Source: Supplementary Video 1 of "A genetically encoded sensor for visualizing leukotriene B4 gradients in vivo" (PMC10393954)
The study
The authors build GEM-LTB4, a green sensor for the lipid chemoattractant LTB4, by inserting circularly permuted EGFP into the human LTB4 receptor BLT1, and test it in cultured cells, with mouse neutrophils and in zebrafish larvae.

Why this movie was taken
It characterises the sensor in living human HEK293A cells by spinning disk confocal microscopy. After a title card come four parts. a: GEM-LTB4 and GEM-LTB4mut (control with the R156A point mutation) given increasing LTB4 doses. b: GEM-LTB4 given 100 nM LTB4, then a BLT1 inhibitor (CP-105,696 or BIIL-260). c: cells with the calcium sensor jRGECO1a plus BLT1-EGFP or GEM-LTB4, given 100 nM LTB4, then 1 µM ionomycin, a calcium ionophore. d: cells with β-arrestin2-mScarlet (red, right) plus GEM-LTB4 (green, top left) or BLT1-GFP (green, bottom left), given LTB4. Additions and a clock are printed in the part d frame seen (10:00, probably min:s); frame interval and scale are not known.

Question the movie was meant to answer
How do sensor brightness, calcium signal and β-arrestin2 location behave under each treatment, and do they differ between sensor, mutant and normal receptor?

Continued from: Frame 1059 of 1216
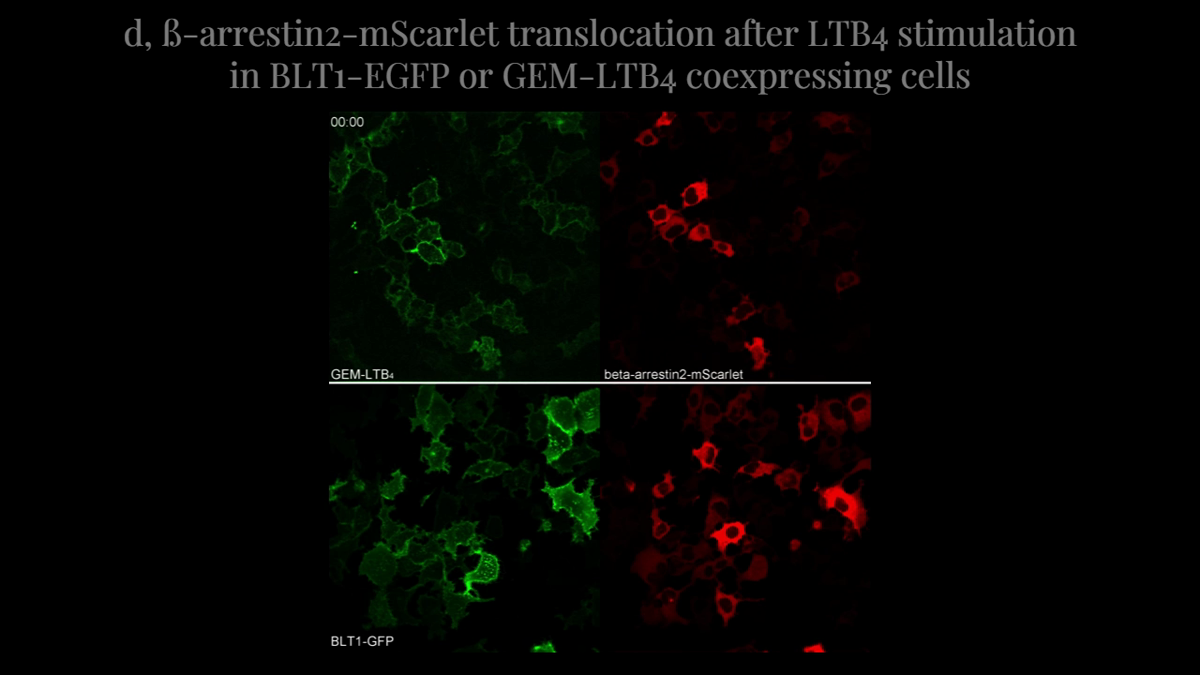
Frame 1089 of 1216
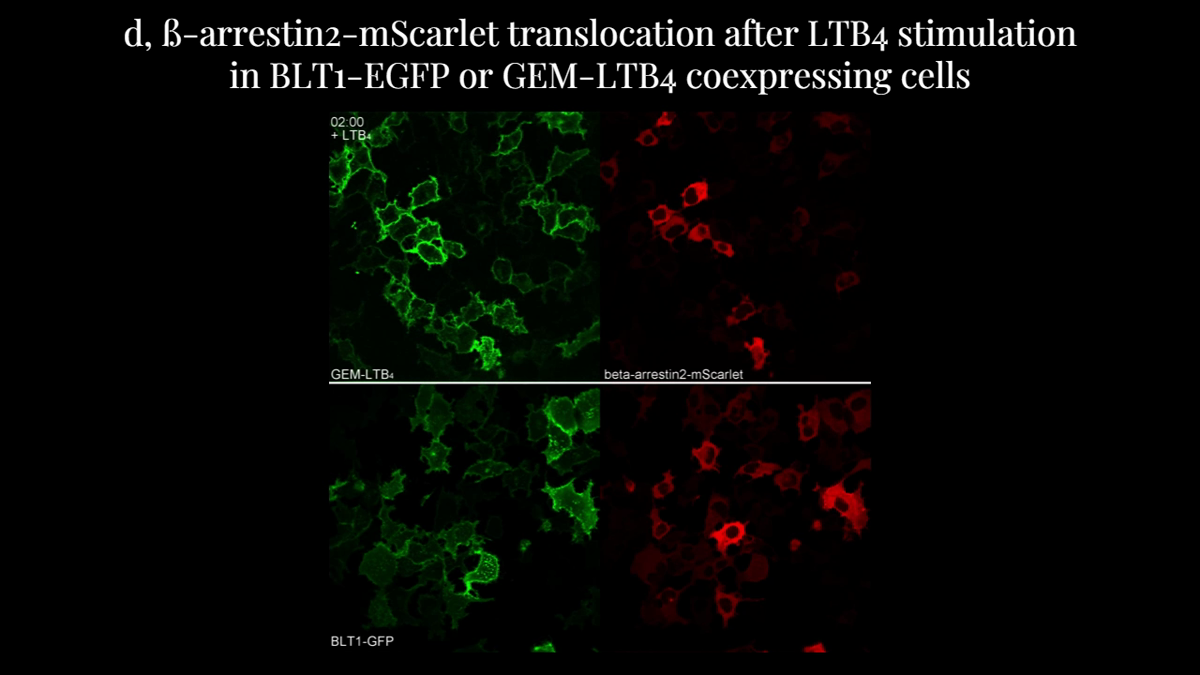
Ligand now reaches both receptors, and normal BLT1 starts drawing arrestin out of the cytosol. GEM-LTB4 stays dim and steady from 00:00 to 01:40, then roughly doubles along borders, contacts and protrusions by 02:00, when LTB4 is first marked. This confirms binding in these cells, while BLT1-GFP barely changes, as expected for a tag that reports location rather than activation.

In the BLT1-GFP field, cytosolic β-arrestin2-mScarlet drops in the same step, by about a quarter in a typical cell. In the large, bright arrestin cell the smooth, filled interior becomes dimmer and the spiky edge stands out more. Probably kinases are phosphorylating active BLT1, which then captures arrestin at the membrane. A focus shift would have dimmed both proteins alike, but BLT1-GFP over the same cytosolic areas changes by only about 2%, so true departure of arrestin is likely. The gain at the rim relative to the cytosol is still modest.

GEM-LTB4 cells lose only about 4% of their cytosolic arrestin and show no clear enrichment at their bright borders. At most about twenty seconds of exposure have passed, so weak recruitment is not yet excluded.

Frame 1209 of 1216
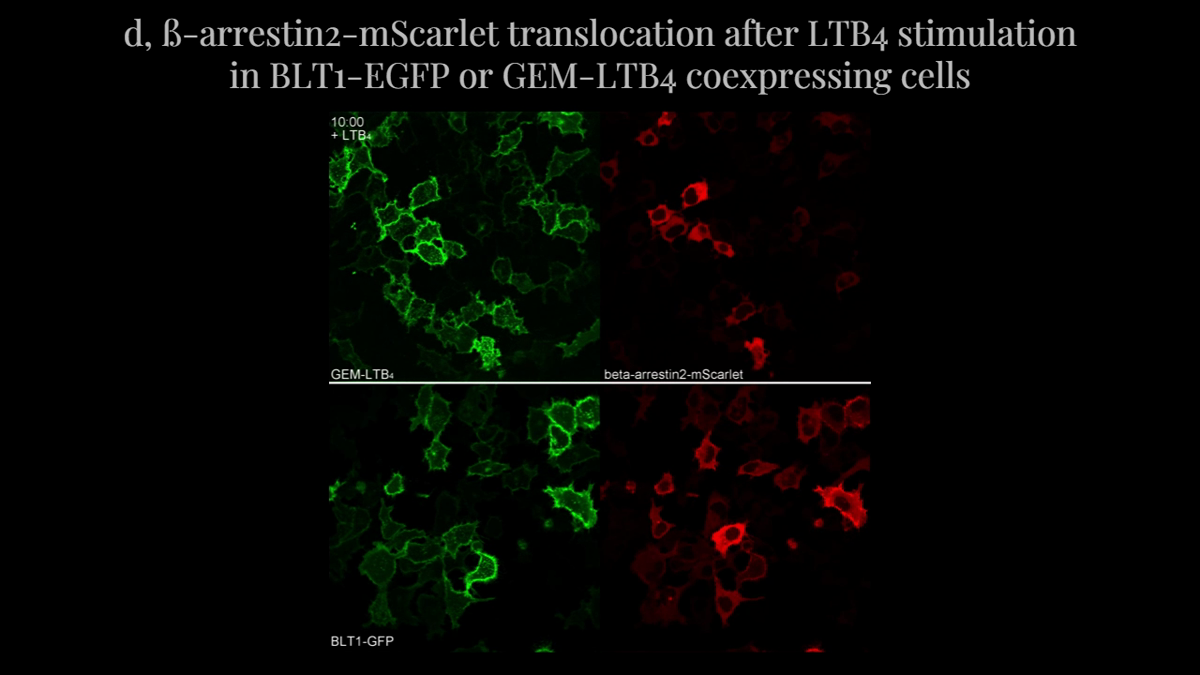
Normal BLT1 now holds arrestin at the surface, while ligand-bound GEM-LTB4 does not visibly do so. In BLT1-GFP cells, cytosolic β-arrestin2-mScarlet keeps falling to about two thirds of its resting level by 02:40, then recovers slightly. In several of them it changes from an even fill to thin rims matching receptor outlines. The rims are already visible between 02:20 and 03:00, within about a minute of LTB4, sharpen to about 05:00 and persist to 10:00. The brightest arrestin cell stays filled, probably because its pool exceeds the available active receptor.

BLT1-GFP outlines also sharpen as flat-body signal fades, so a focus shift contributes, but over the cytosol of the same cells BLT1-GFP stays within about 8%, so focus alone does not explain the loss of arrestin. The speckles in one strong BLT1-GFP cell weaken but remain as a fine pattern without a clear arrestin match, so they may be surface folds or pre-existing vesicles; internalisation remains unproven.

GEM-LTB4 stays bright at the membrane for eight minutes, with arrestin still diffuse and nuclei dark. Together with the calcium silence, this suggests the sensor changes shape without engaging G proteins or arrestin effectively, probably because the inserted barrel obstructs their shared intracellular docking site.

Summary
BLT1 in the plasma membrane binds LTB4, changes shape and normally passes the signal to G proteins and arrestin. GEM-LTB4 turns that shape change into brightness. In part a, it crept up before any ligand, showed no clear response to 1 nM, then rose nearly 30% at 10 nM (06:00–06:20) and about 30% more at 100 nM (by 09:00), while R156A stayed on the membrane and only dimmed. In part b, 100 nM brightened it by 70–90% at 02:00; CP-105,696 reversed about 70% of that gain by 04:10 and BIIL-260 did so more gradually. By 06:00 borders were at or near their level before LTB4, with outlines kept, so receptors probably switched off in place.

In part c, BLT1-EGFP cells fired a calcium pulse from about 02:00, peaking at 02:10 and mostly over by 02:50. GEM-LTB4 cells stayed flat despite bound ligand until ionomycin raised calcium at 06:00. In part d, arrestin began leaving the cytosol of BLT1-GFP cells by 02:00 and formed rims in several by 02:20–03:00, but remained diffuse with GEM-LTB4 to 10:00. The sensor therefore reports ligand with little visible signalling, probably because the inserted barrel hinders coupling.

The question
The movie answers clearly for brightness and calcium, and largely for arrestin. GEM-LTB4 rises stepwise at 10 and 100 nM and the mutant does not (frames 357, 438, 444); a response to 1 nM cannot be told from drift and bleaching (324). Both inhibitors return its signal to or near its resting level (687, 744). Normal BLT1 evokes a brief calcium pulse (843, 852), whereas GEM-LTB4 evokes none visible; ionomycin shows that those cells could report calcium (957, 963). Cytosolic arrestin falls by about a third with normal BLT1 and moves to the rim in several cells, but not visibly with GEM-LTB4 (1089, 1209). Few well-labelled GEM-LTB4 cells, uneven expression and saturated display limit the arrestin comparison, and weak recruitment cannot be excluded.

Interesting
Arrestin left the cytosol almost as fast as calcium rose: both changes are visible when LTB4 is first marked at 02:00, and arrestin loss is complete by about 02:40, while the calcium pulse is fading. Arrestin is therefore early enough to help end the pulse, though store handling could do it alone. Confidence is moderate for the timing and low for the link, because the recordings are separate. Imaging calcium and arrestin together, with and without arrestin knockout, would test this.

After ionomycin, BLT1-EGFP became speckled from about 06:20–06:30, and GEM-LTB4 grainier and brighter from about 06:50. An earlier step in the GEM-LTB4 signal at 06:00 is probably spill from jRGECO1a, but the later rise is not. Sustained calcium may remodel cortex and membrane, or alter the sensor through pH. I am fairly sure of the change, not its cause. Membrane and pH markers, calcium-free medium and R156A controls would separate these.

BIIL-260 cells dimmed later than CP-105,696 cells, losing half their gain about twenty seconds later, and some stayed bright at first, although both drugs were used at 1 µM and marked at 04:00. Antagonist binding or access may differ, since LTB4 release alone should be equal. Confidence is low, with one field each and mixing unknown. Repeats under fast perfusion, with an LTB4 washout control, would test it.

